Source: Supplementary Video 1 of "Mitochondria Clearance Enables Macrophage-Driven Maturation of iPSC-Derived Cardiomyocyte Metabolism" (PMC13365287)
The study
The authors make cardiomyocytes and embryonic-like macrophages from human induced pluripotent stem cells (iPSCs), culture them together, and test how macrophages affect cardiomyocyte mitochondria, metabolism and maturation.

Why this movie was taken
It is a live time-lapse of the coculture. The cardiomyocytes come from an iPSC line (MTK-11) expressing mtKeima, a fluorescent protein targeted to mitochondria; the macrophages carry no fluorescent label. Green is mtKeima at about pH 8 (mitochondria outside lysosomes); red is mtKeima at about pH 4 (mitochondrial material in acidic, lysosomal compartments); overlap looks yellow. The colours are laid over a grey transmitted-light image, which also shows unlabelled cells. Single panel with black side borders; the two supplied frames show no clock, label or scale bar. Frame interval, total duration, scale and age of the culture are not stated for this movie. The caption is uninformative; the match rests on the text citing a supplemental video of this coculture.

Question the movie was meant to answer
How do the labelled cardiomyocytes and unlabelled macrophages behave around each other, and where is the mtKeima signal found over time?

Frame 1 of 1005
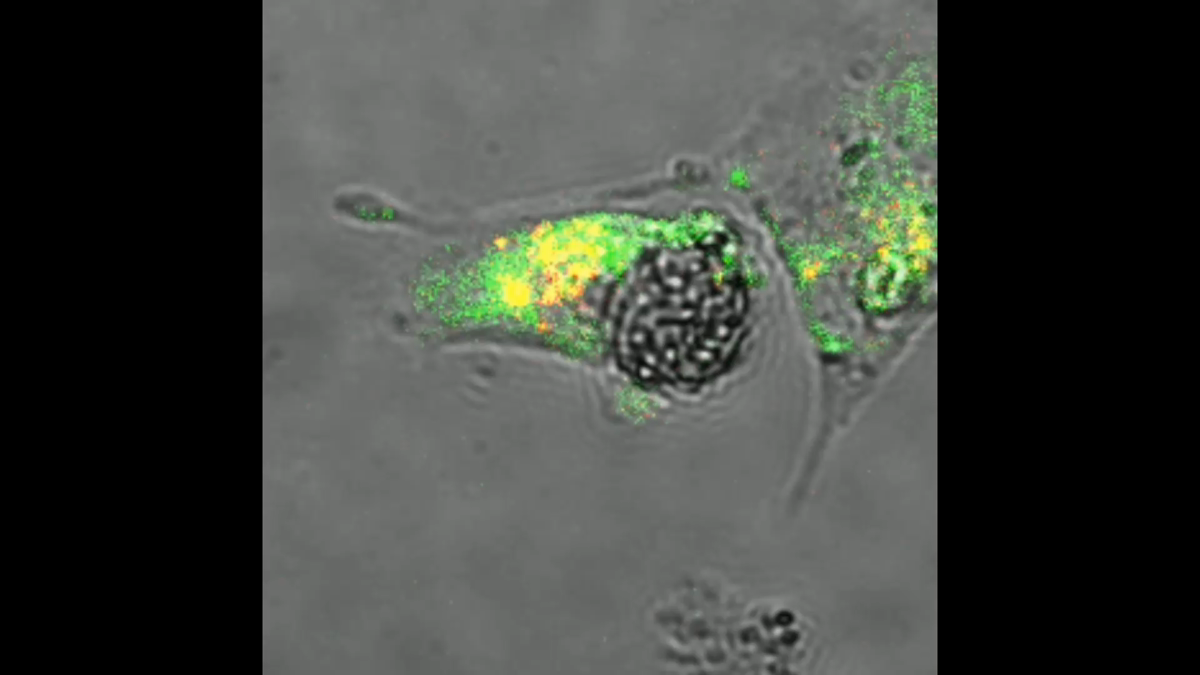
Cardiomyocytes depend on dense mitochondria for the ATP that drives contraction, and they keep that pool healthy by sending worn mitochondria to their own lysosomes (mitophagy). In mouse heart, they also shed mitochondria-containing vesicles that resident macrophages engulf and digest. This coculture lets both routes be watched: only cardiomyocytes make mtKeima, so signal inside an unlabelled macrophage would suggest transfer, and its acidic form would suggest delivery to a lysosome. Keima resists lysosomal proteases, so acidic signal records past delivery as well as ongoing turnover.

At the start, an elongated cardiomyocyte already holds both pools: neutral mtKeima fills much of its cytoplasm, while acidic signal overlaps it in a cluster of bright spots, consistent with basal mitophagy. A neighbouring labelled cell, or group of cells, has sparser spots. Pressed against the first cardiomyocyte is a large, round, vesicle-packed cell, mostly without mtKeima, probably a macrophage, though a rounded, stressed cell is possible without a marker. Labelled material borders its rim, and small patches lie beside it, in the bulbous tip of a thin process and between the cells. These could be shed mitochondria or thin cardiomyocyte extensions; one frame cannot distinguish overlap from uptake, so transfer remains unproven.

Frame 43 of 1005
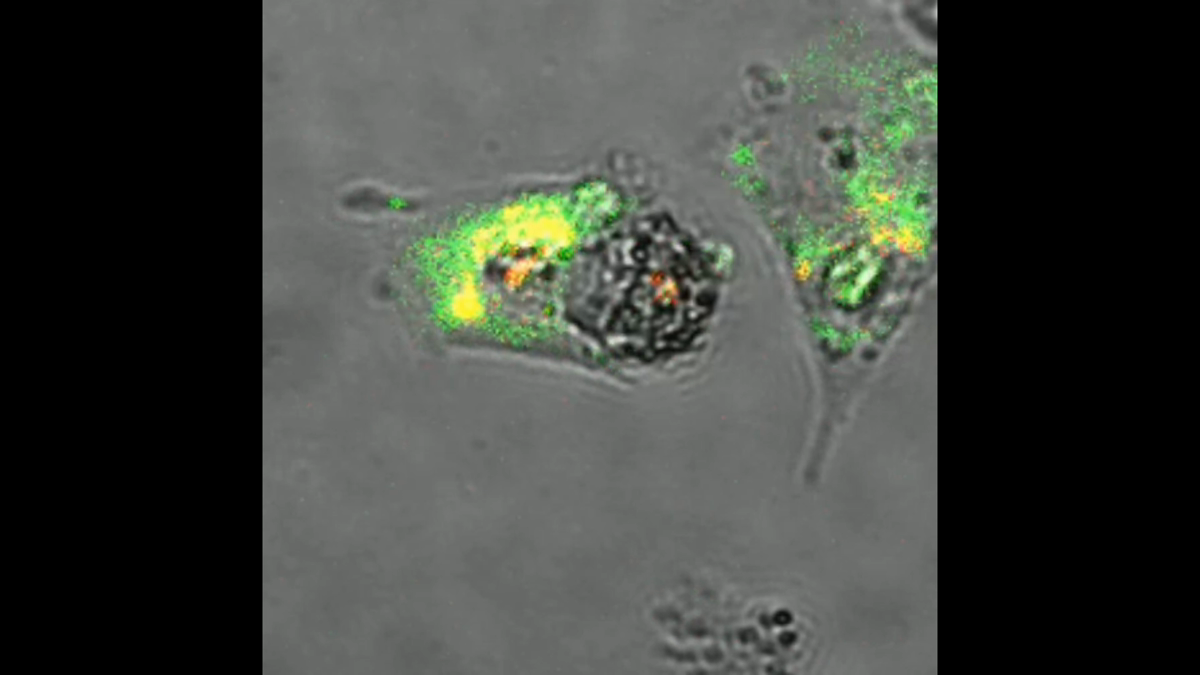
The round cell now probably holds cardiomyocyte-derived mitochondrial material in acidic compartments. As the cardiomyocyte's labelled arm withdraws from its upper surface into a short knob, small mtKeima spots remain within the round cell's outline and become a compact, mainly acidic cluster. Its persistence while the cell's vesicles keep rearranging favours ingested cargo over simple overlap. That ongoing rearrangement also argues against a dead cell and fits an active macrophage, although material above or below it cannot be excluded and no engulfment step is visible.

The cardiomyocyte is reorganising too: its neutral mtKeima now curves around a dark, granular region containing acidic spots. This could be a cluster of its own lysosomes or an intruding macrophage process. The thin process linking it to its neighbour disappears late in the interval, while the patch below the round cell was lost early, probably by retraction.

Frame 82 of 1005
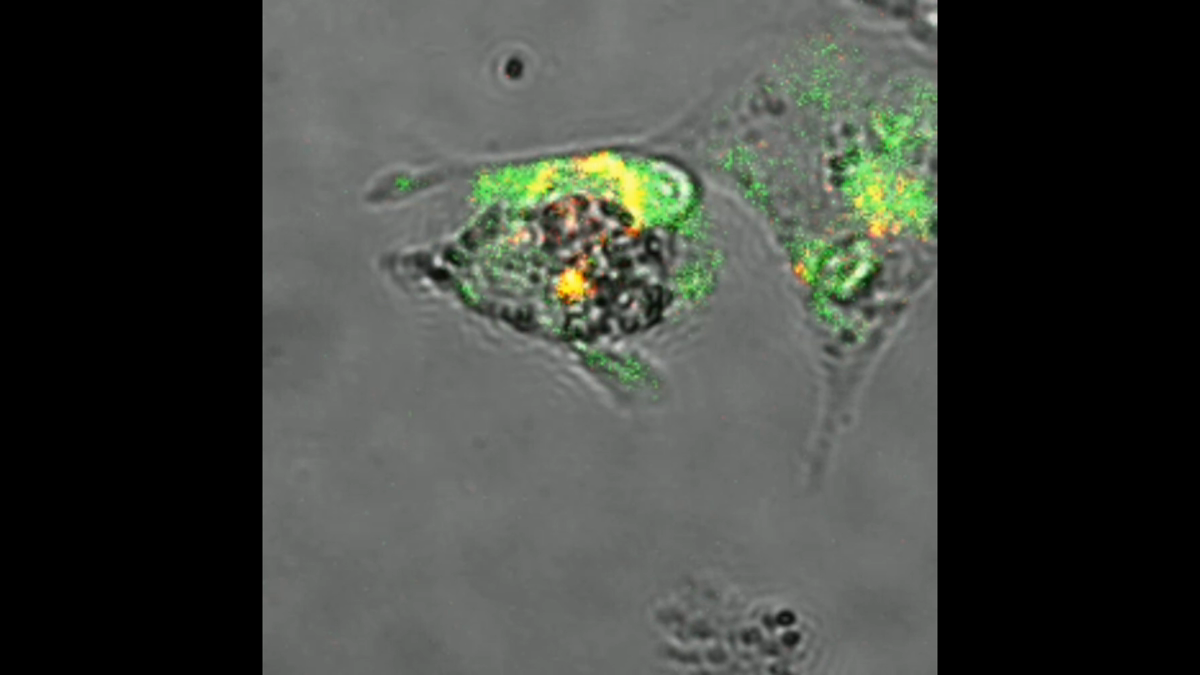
The macrophage, if that is what the round cell is, is now spreading across the cardiomyocyte rather than merely sitting against it. Its granular material briefly emerges beyond the cardiomyocyte's lower edge, then near the end the cell quickly elongates along the cardiomyocyte and extends a dark, tapered process past it. This active shape change, probably actin-driven, strengthens the macrophage identification and favours a macrophage process over the cardiomyocyte's own lysosomes as the source of the dark granules seen earlier.

The cardiomyocyte's neutral mtKeima is displaced into an upper band and patches around the macrophage. Its brightest mixed-signal cluster, long held at the lower edge, probably becomes the one now inside the macrophage's outline; this could be engulfment or only overlap. The earlier cluster in the round cell has meanwhile broken into small, shifting acidic spots, as expected if cargo is moving among its vesicles. The cardiomyocyte also regains a thin bridge to its neighbour, so it remains connected while being deformed.

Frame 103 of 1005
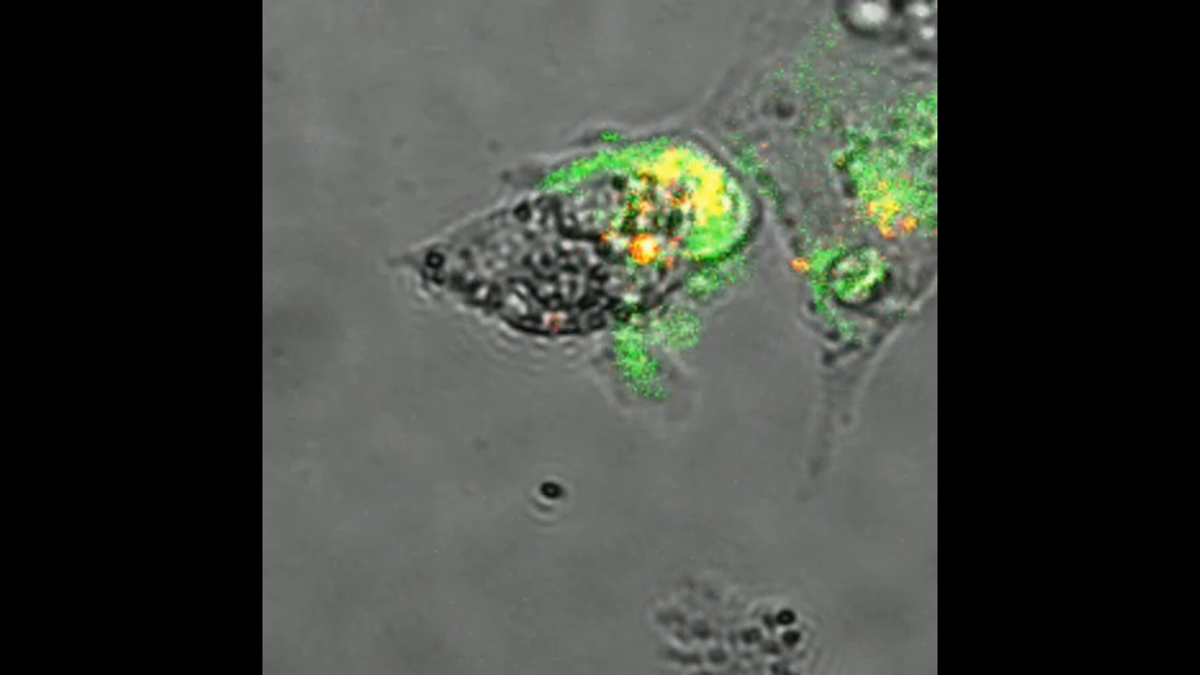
The macrophage is sliding off the cardiomyocyte, and this begins to separate carried cargo from mere overlap. Its vesicle-packed body shifts away from the cardiomyocyte's rounded end into a broad, tapered shape almost free of mtKeima. One small acidic spot, distinct by mid-interval, stays near its lower edge as it clears the cardiomyocyte, which favours ingested mitochondrial material already in a lysosome, though its entry was not seen.

The brightest mixed-signal cluster instead stays beside the cardiomyocyte, as do most of the smaller acidic spots. This weakens my suggestion that the macrophage had engulfed that cluster: it could be the cardiomyocyte's own mitophagy, or material in the part of the macrophage still overlapping it.

The cardiomyocyte contracts its long arm inward, carrying the mitochondria-containing tip with it, and gathers its neutral mtKeima into a crescent near its neighbour. Its lower extension widens and becomes two-lobed, so it is probably remodelling its attachments rather than simply collapsing.

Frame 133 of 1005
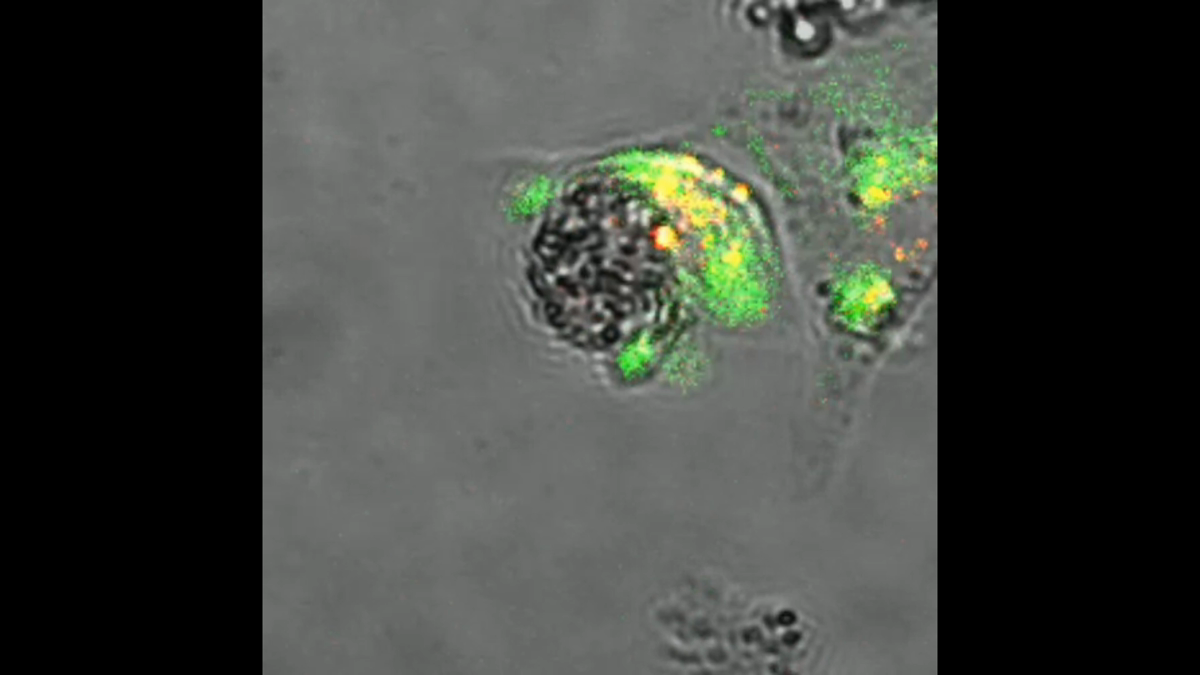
The macrophage has stopped its excursion and rounded up again. It pulls in its tapered tip early, then its vesicles withdraw from the cardiomyocyte's interior into a compact ball. As the granules leave, the cardiomyocyte's mitochondria close the gap, and its neutral mtKeima lengthens into a crescent cupping the macrophage. The dark hollow was therefore probably macrophage overlying or indenting the cell.

Most acidic spots stay in the crescent, some along its outer edge, which favours the cardiomyocyte's own mitophagy. The brightest mixed cluster holds at the shared border, so its owner remains unclear. The macrophage's acidic spot loses distinctness early, leaving only faint specks; cargo may have dispersed or left focus, so evidence for uptake is no stronger.

The cardiomyocyte's upper arm stretches around the macrophage, and its labelled end becomes a separate-looking patch, perhaps still joined by a thin, mitochondria-poor link. In the neighbouring labelled area, a ring of neutral mtKeima condenses into a compact body with acidic overlap, possibly local mitochondrial clustering with mitophagy.

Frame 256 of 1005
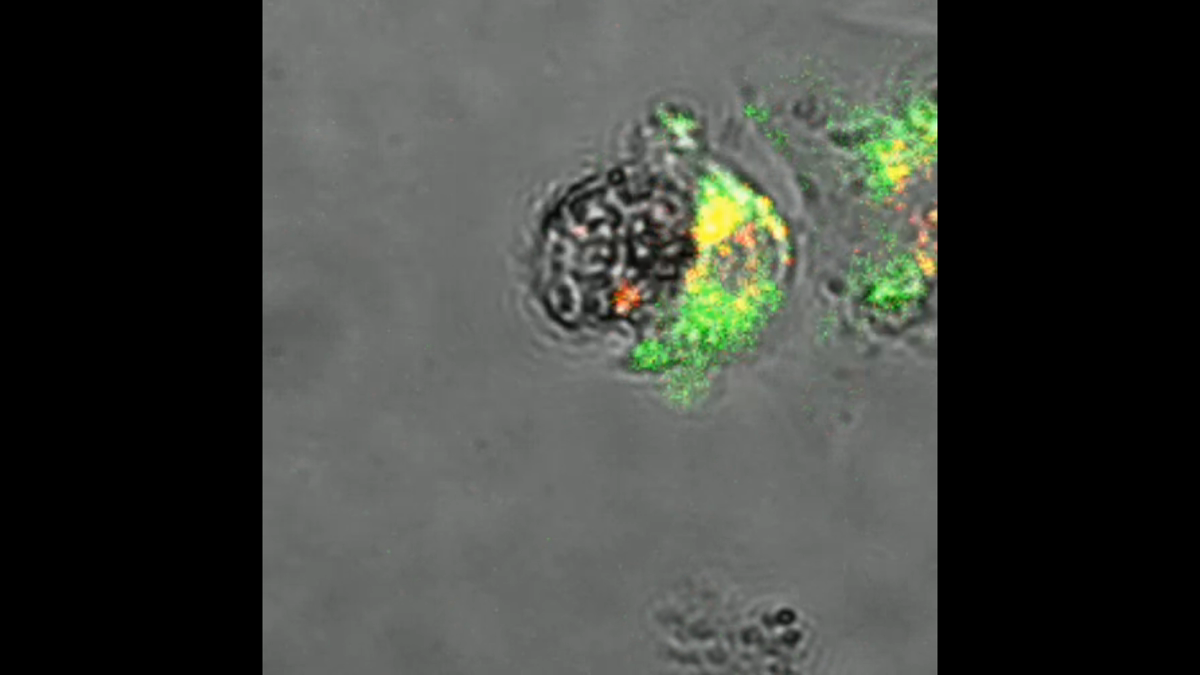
The macrophage now gives the strongest evidence so far for acidifying cardiomyocyte mitochondria. The movie circles two episodes, but each is one step between successive images that are then held on screen, so intermediate stages and duration are not resolved. In the first, diffuse neutral mtKeima at the cell border gives way to a small acidic spot inside the macrophage's edge; this is weaker in the next image and lost in the one after, while another acidic spot appears near the far side. In the second, a mainly neutral spot lies among vesicles in the macrophage's lower part, facing the cardiomyocyte's lower patch, for two images. A larger, brighter, predominantly acidic spot then takes its place and remains in the following image. This fits proton pumping and lysosome fusion acidifying a phagosome. The cargo's entry is not resolved, and a different vesicle moving into focus could mimic either switch. The macrophage's fine granules also give way to some larger vacuoles, possibly by vesicle fusion.

The cardiomyocyte shortens and rounds. Its bright border cluster merges into a larger mixed mass on its own side, favouring cardiomyocyte ownership, while its lower mitochondrial patch rejoins the main body, suggesting an extension rather than shed material. Late in the interval, the far labelled end pulls in quickly over the macrophage's top, probably as its thin link retracts.

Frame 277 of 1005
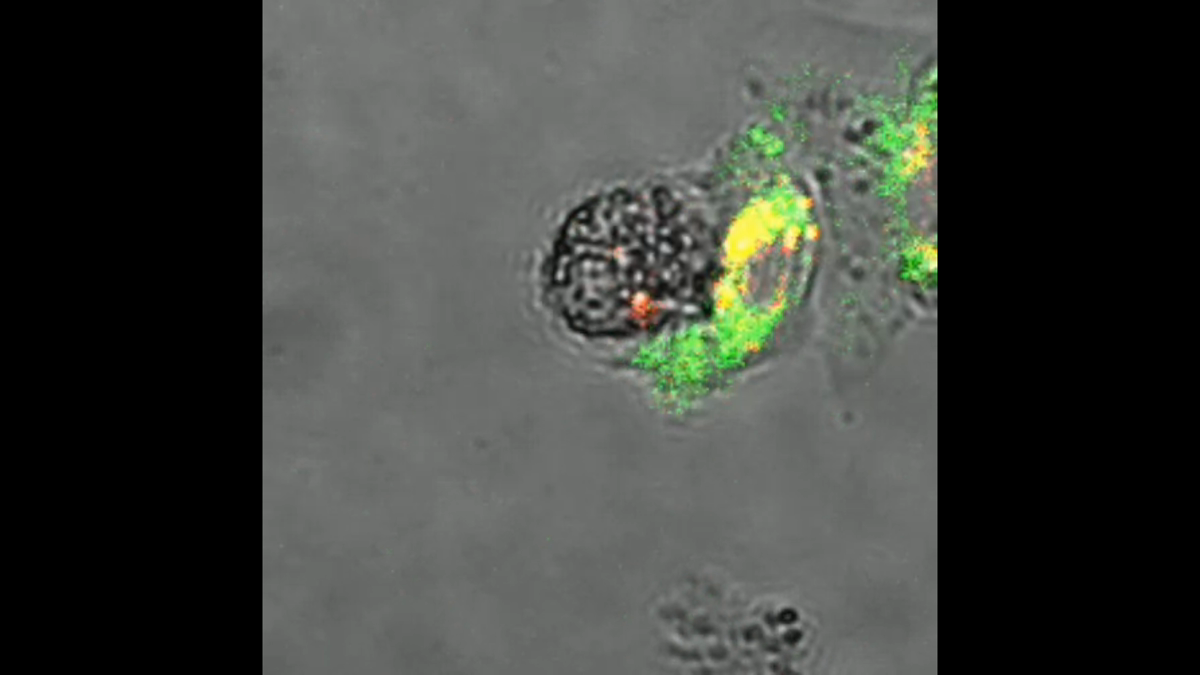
The macrophage is retaining its acidic mitochondrial cargo. Its largest acidic mtKeima spot stays among its shifting vesicles as the cell draws back from the cardiomyocyte and a cleft opens between their upper edges. The spot loosens and dims mid-interval, then becomes compact again without regaining a clear neutral signal. This persistence makes a passing focus change less likely and fits a lysosome or mature phagosome, though it does not show how the cargo entered. A second, fainter acidic spot sits at the far edge, then in the last image near the cell's middle; so large a shift in one step could be vesicle transport or a different vesicle coming into focus. The larger vacuoles give way to finer granules again, so their earlier appearance may have been transient.

The cardiomyocyte quickly draws its upper labelled end off the macrophage into its own body, supporting a continuous arm rather than shed material, then extends it toward its neighbour. Its bright mixed mass stretches along its own border, further supporting cardiomyocyte ownership. Mitochondria and acidic spots now surround a smooth, mtKeima-poor oval, probably the nucleus, suggesting that perinuclear mitophagy accounts for much of this signal.

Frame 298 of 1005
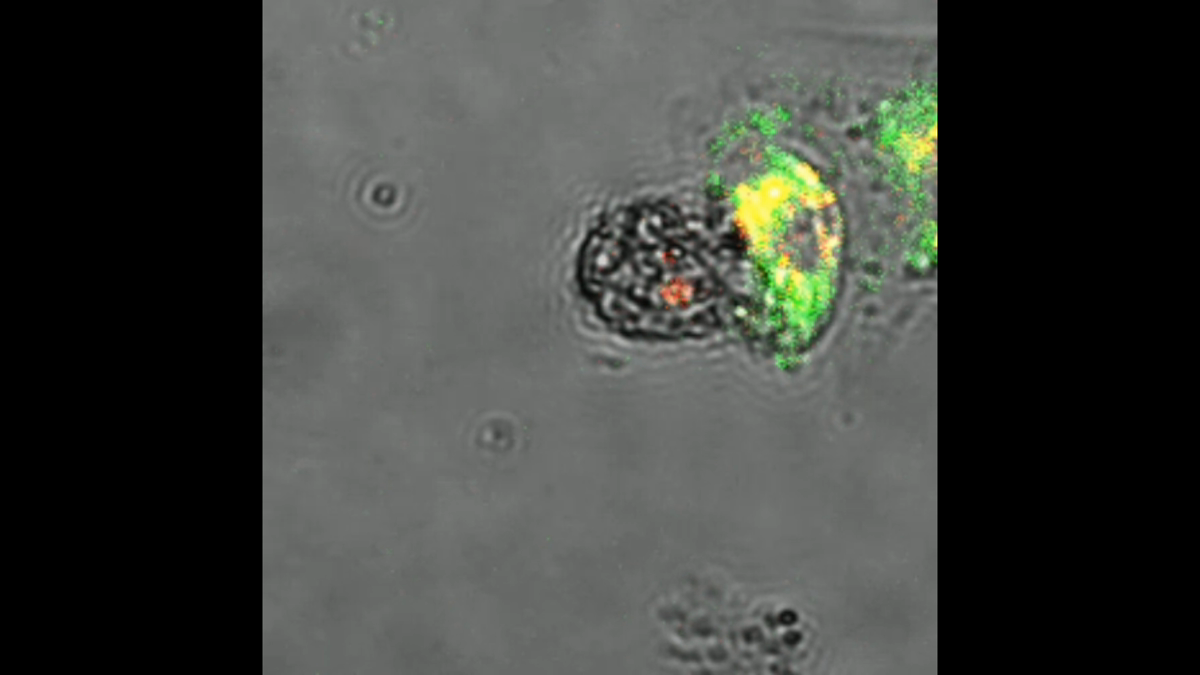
The macrophage is carrying its acidic mitochondrial cargo as it moves, which strengthens the case that the material is inside it. Its body shifts toward the cardiomyocyte, with the rear pulled along fastest late, and the largest acidic mtKeima spot travels with it, loosening and elongating but never regaining a clear neutral signal. Meanwhile the cardiomyocyte withdraws its lower mitochondria-filled lobe from beneath the macrophage, mostly late, yet the spot stays behind among the macrophage's vesicles. Overlap with that lobe is therefore an unlikely explanation, and lysosomal retention fits better. A smaller acidic spot nears or briefly joins the larger one, then is distinct again, consistent with vesicle transport.

The cardiomyocyte becomes a compact oval, and its bright mixed mass moves with it, further supporting its own mitophagy. At its lower border, dark granules now mingle with sparse neutral mtKeima, so the macrophage may be extending over or probing the cell there; no fragment visibly crosses.

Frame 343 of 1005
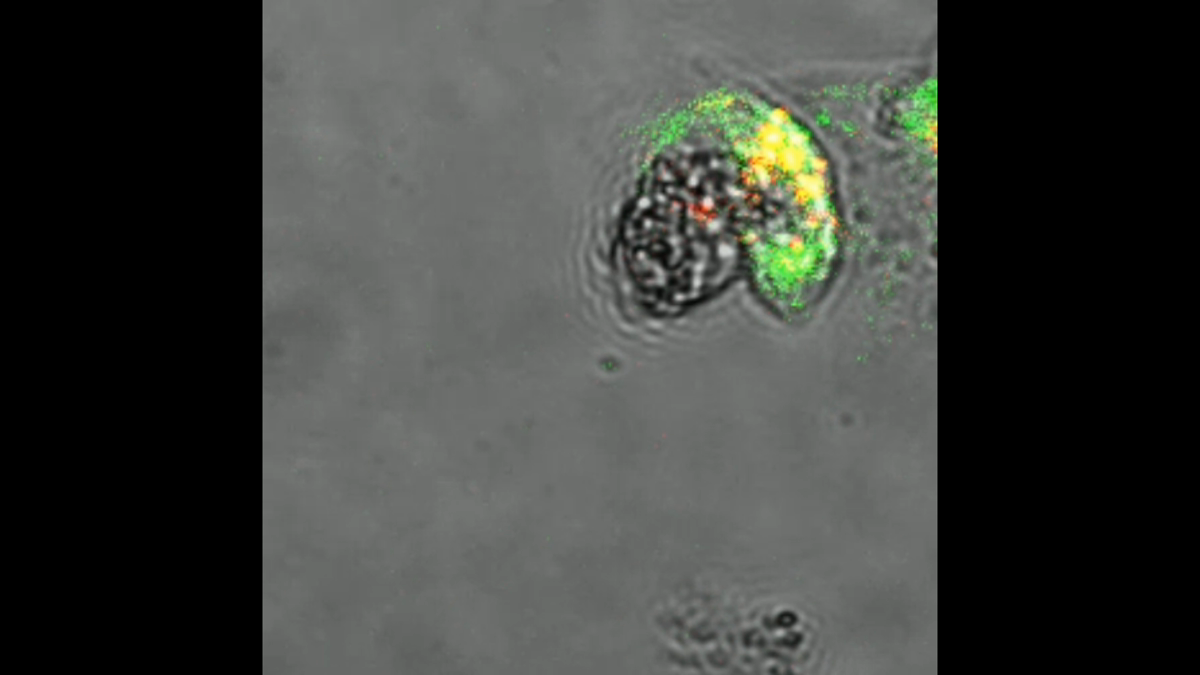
The macrophage is renewing its close contact and, by the end, probably pushing a process over or into the cardiomyocyte. First the probing at the lower border ends: the dark granules there clear and a smooth edge forms early. The macrophage then presses upward along the cardiomyocyte, and late its granules reach into the middle of the cell, separating the bright mixed mass from the neutral mitochondria below. They now obscure the smooth oval I took for the nucleus, so the nucleus may be covered or displaced.

The macrophage's acidic mtKeima cargo travels with its body and stays mostly acidic, supporting lysosomal retention. The cardiomyocyte's mixed mass breaks into more distinct spots late, several acidic ones at the macrophage border; these are candidates for transfer, but none visibly crosses, and its own lysosomes being pushed apart would look similar.

Meanwhile, the cardiomyocyte stretches its sparsely labelled upper lobe into a thin hood over the macrophage, so both cells are actively shaping the contact.

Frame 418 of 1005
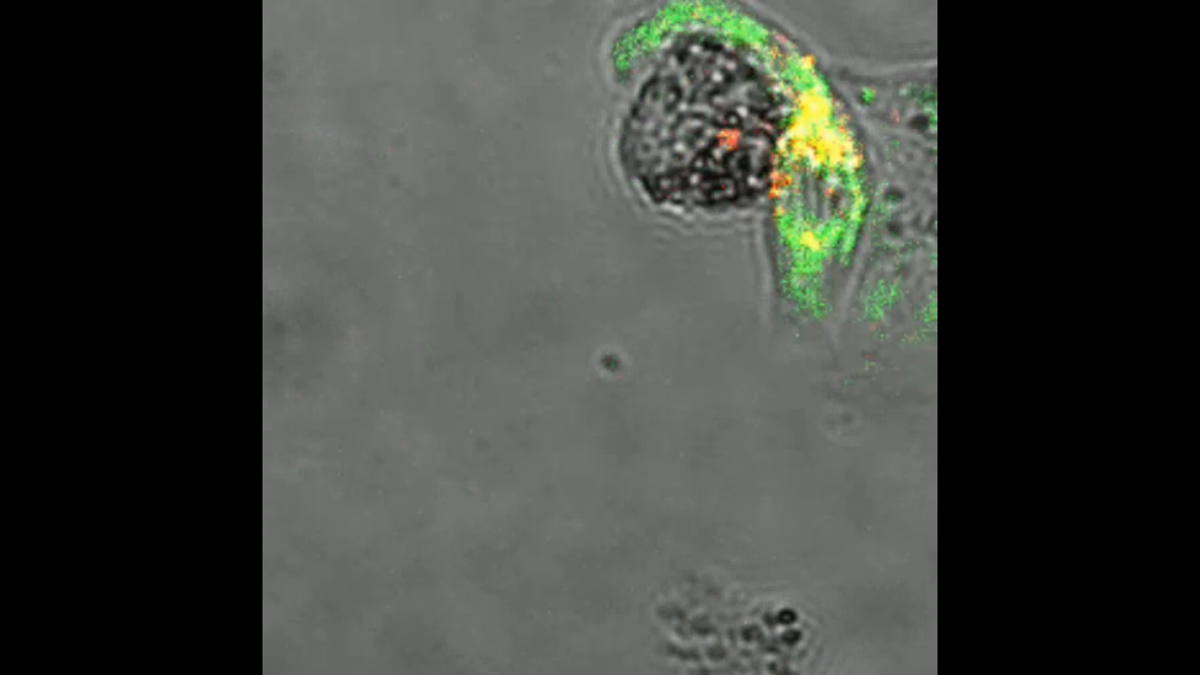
The cardiomyocyte recovers from the macrophage's probing and spreads again along its long axis. The macrophage's granules withdraw from the cell's middle early, and the smooth, mtKeima-poor oval reappears there, so the probable nucleus was covered or briefly displaced, not lost. The cardiomyocyte then tapers downward into a broad, mitochondria-poor edge, while neutral mitochondria beside the oval line up in lengthwise strands, as expected if they follow its stretching cytoskeleton. Its upper hood thickens and fills with neutral mtKeima, probably by mitochondria moving into it, and cups the rounded macrophage as both shift upward.

The macrophage's acidic cargo still travels with it: the spot nears the shared border mid-interval, then sits deeper again without turning neutral, further supporting lysosomal retention. Mixed spots line the cardiomyocyte's side of that border late, some becoming more acidic. This could be local mitophagy or material poised for transfer, but none visibly crosses. The neighbour's dense mitochondrial patch disperses as its labelled area spreads.

